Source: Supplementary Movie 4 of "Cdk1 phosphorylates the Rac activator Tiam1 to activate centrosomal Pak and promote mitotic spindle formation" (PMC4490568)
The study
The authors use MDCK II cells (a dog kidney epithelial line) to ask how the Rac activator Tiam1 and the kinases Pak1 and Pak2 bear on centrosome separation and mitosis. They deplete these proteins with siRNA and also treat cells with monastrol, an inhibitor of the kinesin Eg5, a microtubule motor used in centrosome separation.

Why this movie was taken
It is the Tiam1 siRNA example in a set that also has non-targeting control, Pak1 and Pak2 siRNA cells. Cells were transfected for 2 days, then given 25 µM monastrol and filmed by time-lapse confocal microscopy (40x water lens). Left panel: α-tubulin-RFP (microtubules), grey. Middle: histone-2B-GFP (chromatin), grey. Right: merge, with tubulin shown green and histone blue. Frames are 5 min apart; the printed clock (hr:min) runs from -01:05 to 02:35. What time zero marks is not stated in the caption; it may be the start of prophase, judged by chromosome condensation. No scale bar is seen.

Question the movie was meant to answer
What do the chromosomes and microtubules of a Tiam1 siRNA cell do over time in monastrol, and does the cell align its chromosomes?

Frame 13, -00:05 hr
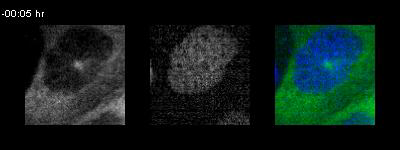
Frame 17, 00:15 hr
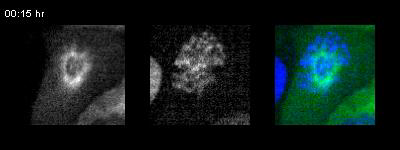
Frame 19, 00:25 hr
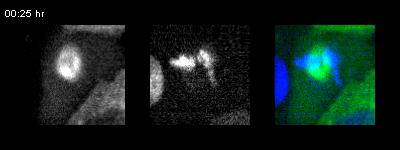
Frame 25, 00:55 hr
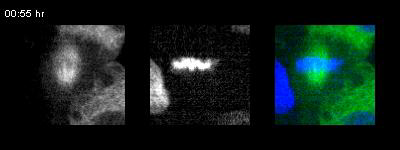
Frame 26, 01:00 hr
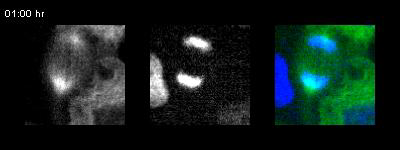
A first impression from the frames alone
The array shortens after probable envelope breakdown, then lengthens again. Seen: the asters at 00:10 and the ring at 00:15 have similar extents. The ring is shorter at 00:20 and stays compact at 00:25, then the tubulin oval is about a quarter longer by 00:35 as chromosomes form a band. Established: outward force on the poles changes at envelope breakdown, and K-fibres or Kif15 can maintain bipolarity with low Eg5 activity. Inference: the poles may start to collapse when envelope-based pulling is lost, then be rescued by kinetochore fibres, Kif15 or residual Eg5. Early separation would then be a head start that lets the spindle survive a weak period, rather than continuous full-strength outward force. Tilt is a serious alternative.

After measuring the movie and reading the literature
Separated spindle poles draw together around envelope breakdown
In flat images of three out of three dividing dog kidney cells with a weakened Eg5 motor, the spindle narrowed the distance between its two ends around the time the nucleus opened, though only one of the three cells shows this in a way that tilting is unlikely to explain.

First, what is missing. The claim needs 3D pole positions, the same cells without monastrol, and a Kif15 or kinetochore perturbation. None is in these movies, so cause and rescue are untested.

What is seen: in 3 of 3 dividing cells, one per siRNA, the poles or the array draw in around envelope breakdown. In the Tiam1 siRNA cell the asters part from 6 to 36 px (frames 14-16). The array is 36-42 px at frame 17, about a fifth shorter at frames 18-19 and back by frame 21. This holds at the 30, 40 and 50% thresholds and exceeds pixel noise; at 60% the mask breaks up. Clipping at frame 18 should work against it.

Several measurements go the other way. One of the two length measures falls almost as far in a metaphase frame (frame 23). A 36-40 degree tilt would explain the dip. At frame 18 the chromosomes form a broad rosette round a hollow tubulin ring, as a partly end-on spindle would. So the first reader's observation is confirmed, but this movie alone does not separate shortening from tilt.

The Pak2 siRNA cell is the best evidence, and the only 1 of 3 where tilt is unlikely: poles 50 px apart come to 17.7 px within one 5 min step and then 15.5 px, both visible, chromosomes on either side. Tilt would have to reach about 70 degrees. In the Pak1 cell asters 43 px apart close to 34 px, then to one unresolved focus for about half an hour, before two foci and anaphase; poles stacked in depth remain possible. Lengthening again before anaphase is seen in 2 of 3; Pak2 stays at about 15-20 px.

The reader's mechanism is therefore only partly supported. The control cell never separated its asters, so it cannot show absence. Without monastrol, the paper's fixed cells have lower mean distance in prometaphase than prophase for Pak2 and non-targeting siRNA (Fig 5) but not for Tiam1 depletion (Fig 3). U2OS spindles also shorten after breakdown without an Eg5 drug (PMC13258745, a check, the nearest paper opened). Collapse of separated centrosomes under Eg5 block before breakdown is in print (PMC7262599).

The source paper scored time to metaphase only (Fig 7f). Its stills skip the short frames of this cell but print the near-monopolar Pak1 stage without comment (Supp Fig 7e).

I call this a new case of a known kind, in three cells. The next step is 3D centrosome tracking through breakdown, with and without monastrol, asking whether the smallest gap predicts division.

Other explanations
Tilt of a constant-length spindle: needs 36-40 degrees in the main cell; frame 18 looks like a partly end-on rosette round a hollow ring and its chromosome mass is broad. About 40% as main cause there; under 10% for Pak2; about 35% for Pak1, whose single focus could be poles stacked in z. | Ordinary relaxation: prophase poles span a wide nucleus and draw in to spindle length on breakdown whatever the drug; about 50%, compatible with the best explanation. For: monastrol-free fixed means in Fig 5 (Pak2#1 about 12.4 -> 10.7 um, Pak2#2 14.4 -> 10.6, NT 9.8 -> 8.6, read by eye) and U2OS. Against: Tiam1 shRNA means do not fall (about 12.6 -> 13.5 um), and the Pak2 movie fall, about threefold, far exceeds those means. | Change of measured object or brightness: 10%; array-to-array length from 17 to 18 still falls. | Focus or clipping: 5-10%; frame 23 shows focus can alter the half-height length by as much.

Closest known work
Nearest: PMC13258745 (opened at passages): U2OS spindles elongated at NEBD gradually shorten afterwards; in asynchronous cells pole distance rarely grows after NEBD. Same: post-breakdown shortening. Differs: no Eg5 inhibitor, other cell line, and no re-lengthening in the passages read. | PMC7262599 (opened): STLC on G2-arrested U2OS makes separated centrosomes fall back together. Same: collapse with Eg5 blocked. Differs: before NEBD, drug added after separation. | PMC5509784 (opened): Eg5-independent HeLa need envelope dynein in prophase, then Kif15 in prometaphase; it summarises Raaijmakers 2012, which I did not open. No pole-distance course across NEBD in passages read. | PMC9393730 (opened): RPE-1 spindle length over time; STLC collapses 78% of metaphase spindles; no dip reported. | PMC5405935 (opened): Kif15 acts after NEBD. | PMC8014196 (opened): review. What is left as new: the fall and survival in partly Eg5-inhibited MDCK cells depleted of Tiam1, Pak1 or Pak2, one cell each.

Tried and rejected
Array length at 60% of peak (mask fragments). Automatic two-peak distances in Pak1 frames 15-21 (second peak is background or neighbour). Pak2 frames 23 and 31 (wrong peak pairs) and 40-41 (anaphase). NT control as a negative: rejected, asters never clearly apart. Focus or bleaching as sole cause: brightness varies, but in Pak2 both foci stay visible through the fall. Chromosome extents do not separate tilt from congression, and lean slightly towards tilt in the main cell. Regain as a general feature: rejected, Pak2 lacks it.

